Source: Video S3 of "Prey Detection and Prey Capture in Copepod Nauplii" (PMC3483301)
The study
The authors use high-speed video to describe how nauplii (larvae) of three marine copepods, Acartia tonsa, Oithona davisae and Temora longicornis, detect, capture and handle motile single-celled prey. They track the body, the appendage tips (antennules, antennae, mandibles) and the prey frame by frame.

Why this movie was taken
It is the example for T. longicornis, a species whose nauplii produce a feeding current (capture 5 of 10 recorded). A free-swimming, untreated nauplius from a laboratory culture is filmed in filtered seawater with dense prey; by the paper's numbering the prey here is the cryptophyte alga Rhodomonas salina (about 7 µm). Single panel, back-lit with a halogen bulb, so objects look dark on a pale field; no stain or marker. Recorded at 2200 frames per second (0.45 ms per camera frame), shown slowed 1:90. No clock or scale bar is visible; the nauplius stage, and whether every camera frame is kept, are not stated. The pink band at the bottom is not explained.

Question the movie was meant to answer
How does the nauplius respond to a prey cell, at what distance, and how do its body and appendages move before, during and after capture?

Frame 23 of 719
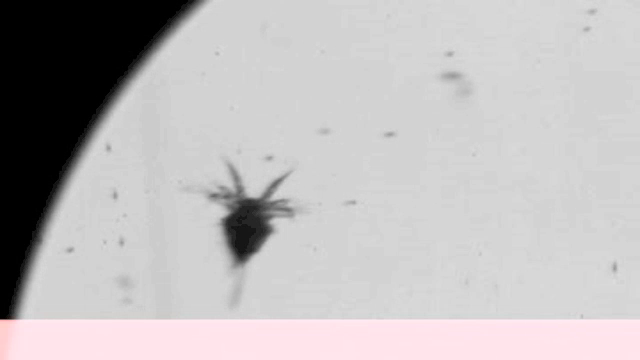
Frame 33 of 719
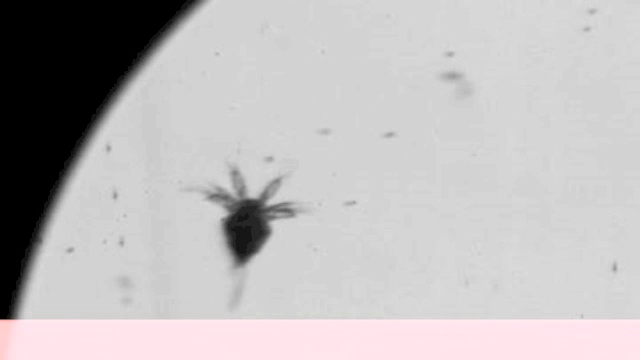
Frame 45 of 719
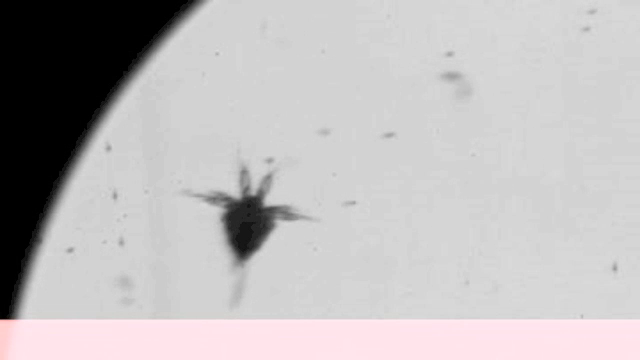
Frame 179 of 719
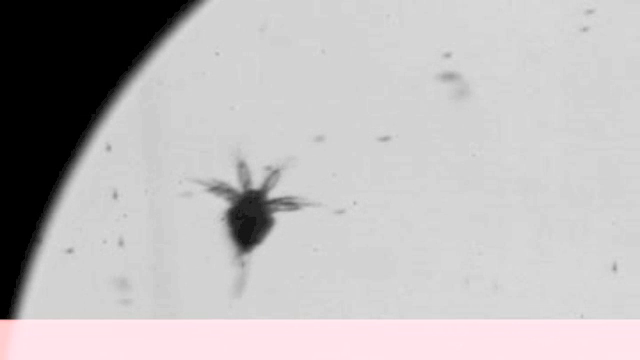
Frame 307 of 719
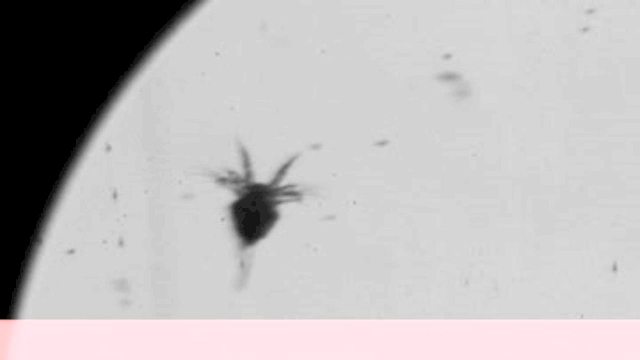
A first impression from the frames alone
The antennule crosses the alga for several beats without a response, then the nauplius turns within milliseconds of the cell moving with the limb. The alga lies over or beside the antennule from about frame 97, and the limb swings across it repeatedly while the beat stays unchanged. In the last beat (about frames 279-305) the cell shifts rapidly outward with the limb, and the body starts to turn at about frame 309. If every camera frame is kept, the delay from the start of co-movement to the turn is about 14 ms or less, under one normal beat. This suggests that proximity in projection is not enough, and that firm contact or bending of particular setae may trigger a fast reflex. The earlier crossings may also have been at a different depth, so a contact threshold is an inference.

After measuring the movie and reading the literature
Larva turns after repeated brushes with its food
In one filmed capture, a tiny copepod larva swept its antennule across an alga in four beats without reacting, carrying it further each time, and turned in the fifth, a delayed response of the kind the authors already describe.

What cannot be tested comes first. This is one nauplius, one alga and one camera view. Touch, seta bending, depth and the cause of the turn are not seen, and no second Temora movie exists.

The reader saw an antennule cross an alga for several beats without effect, then a turn within milliseconds of the cell moving with the limb. The first half holds. The limb overlaps the alga in five successive beats and no turn follows in four. The beat stays steady, with antennule peaks every 46-50 frames. The turn is abrupt: compared with five earlier beats, body motion is ordinary to frame 305 and far outside their variation from 307.

The second half came out against the reader. The cell's outward displacement per crossing was about 0, 1.3, 4.6 and 7.0 pixels, then about 8, for a limb excursion of 10-13 pixels. Two free cells moved 0.4-1.7 pixels the other way and the body drifted 0.5-1.7 pixels outward, so the small value in beat 2 could be drift but those in beats 3-5 could not. The fourth beat dragged the cell nearly as far as the last and no turn followed. A lag under 14 ms depends on starting the clock in the last beat; started in beat 3 it is about 50 ms.

One feature favours the reader. A dark bump, probably the cell, lies on the outer edge of the antennule only in the last beat (1 of 6 beats, in 4 of 5 limb-angle bins), from about 7 ms before the turn. There the limb would push the cell rather than drag it. Because the antennule rotates about its axis, this may be a projection effect.

The paper covers the core. Temora responds only after prey touches setae, and in five of ten events, citing Fig. 8, which is this one, it backed after a mean lag of 60 ms. Fig. 7C plots about five unchanged beats and then the sudden change, although its marked start gives a lag near 113 ms, which loosens my match to 60 ms. Table 1 gives no detection distance. The growth in displacement and the side change were not found there. Outside the paper, the nearest report opened is an adult Centropages whose antennular seta touched a diatom chain several times before it turned.

I judge this the paper's delayed contact response, about 60% likely (inference); a fast trigger in the last beat about 25%; a chance or beat-timed turn about 10%. Two-camera films of many encounters, resolving setae, would decide.

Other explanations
1) Fast trigger (about 7-12 ms) by a particular contact in the last beat, e.g. the cell slipping to the outer side so that the outward-swinging limb pushes it rather than drags it. For: the outer bump is present in 1 of 6 beats, the one that turns, about 7 ms before onset. Against: n=1; depth unknown; the antennules rotate about their axes, so the side may be projection; setae bending not visible. About 25%.

2) Earlier crossings were at another depth, with viscous drag but no touch until the last beat. For: beats 1-2 show little displacement beyond drift. Against: about 45-55% of limb excursion in beats 3-4 means very close range, though drag alone is not excluded. This is a version of rival 1 and shares its probability.

3) Turn spontaneous or timed by the beat. For: onset is near the widest limb position, where the stroke reverses. Against: five earlier reversals in this movie (5 of 5) gave no turn, and the paper describes backing in other captures. About 10%.

4) Splice or dropped frames. Against: checks. Under 5%.

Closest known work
PMC3483301 (source, opened): nearest; same event, contact needed, mean lag about 60 ms, then backing. Left as new: displacement per beat and the last-beat side change.

PMC10336373 (passages opened): nearest outside it; adult Centropages typicus, a distal antennule seta touched a diatom chain multiple times, then the copepod turned and captured it. Same sequence; differs in stage, species, swim-and-sink motion and prey.

PMC6882890 (passages opened): proposes that oscillating near-field flow lets setae sense particles in adult Leptodiaptomus; relevant to the non-contact rival.

PMC3480368 (passages opened): Temora nauplius swimming kinematics, about 40 Hz beat; no prey response in passages read.

PMC10571817 (passages opened): Paracalanus rejection mediated by touch; no repeated-crossing lag in passages read.

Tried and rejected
- Tracking the darkest spot jumped onto the limb in frames 155-181; local maxima in windows where the cell is visible were used instead.
- Body orientation was too noisy to time the turn; phase-matched centroid velocity was used.
- Matching the outer-edge bump by time alone allowed phase error; repeated by limb angle, where the bump remained in 4 of 5 bins.
- Flow or body drift as the cause of cell displacement: tested on two free cells and the body; rejected for beats 3-5, not for beat 2.
- 'Co-movement only in the last beat': rejected.
- Acartia and Oithona movies as controls: unsuitable, different feeding mode.

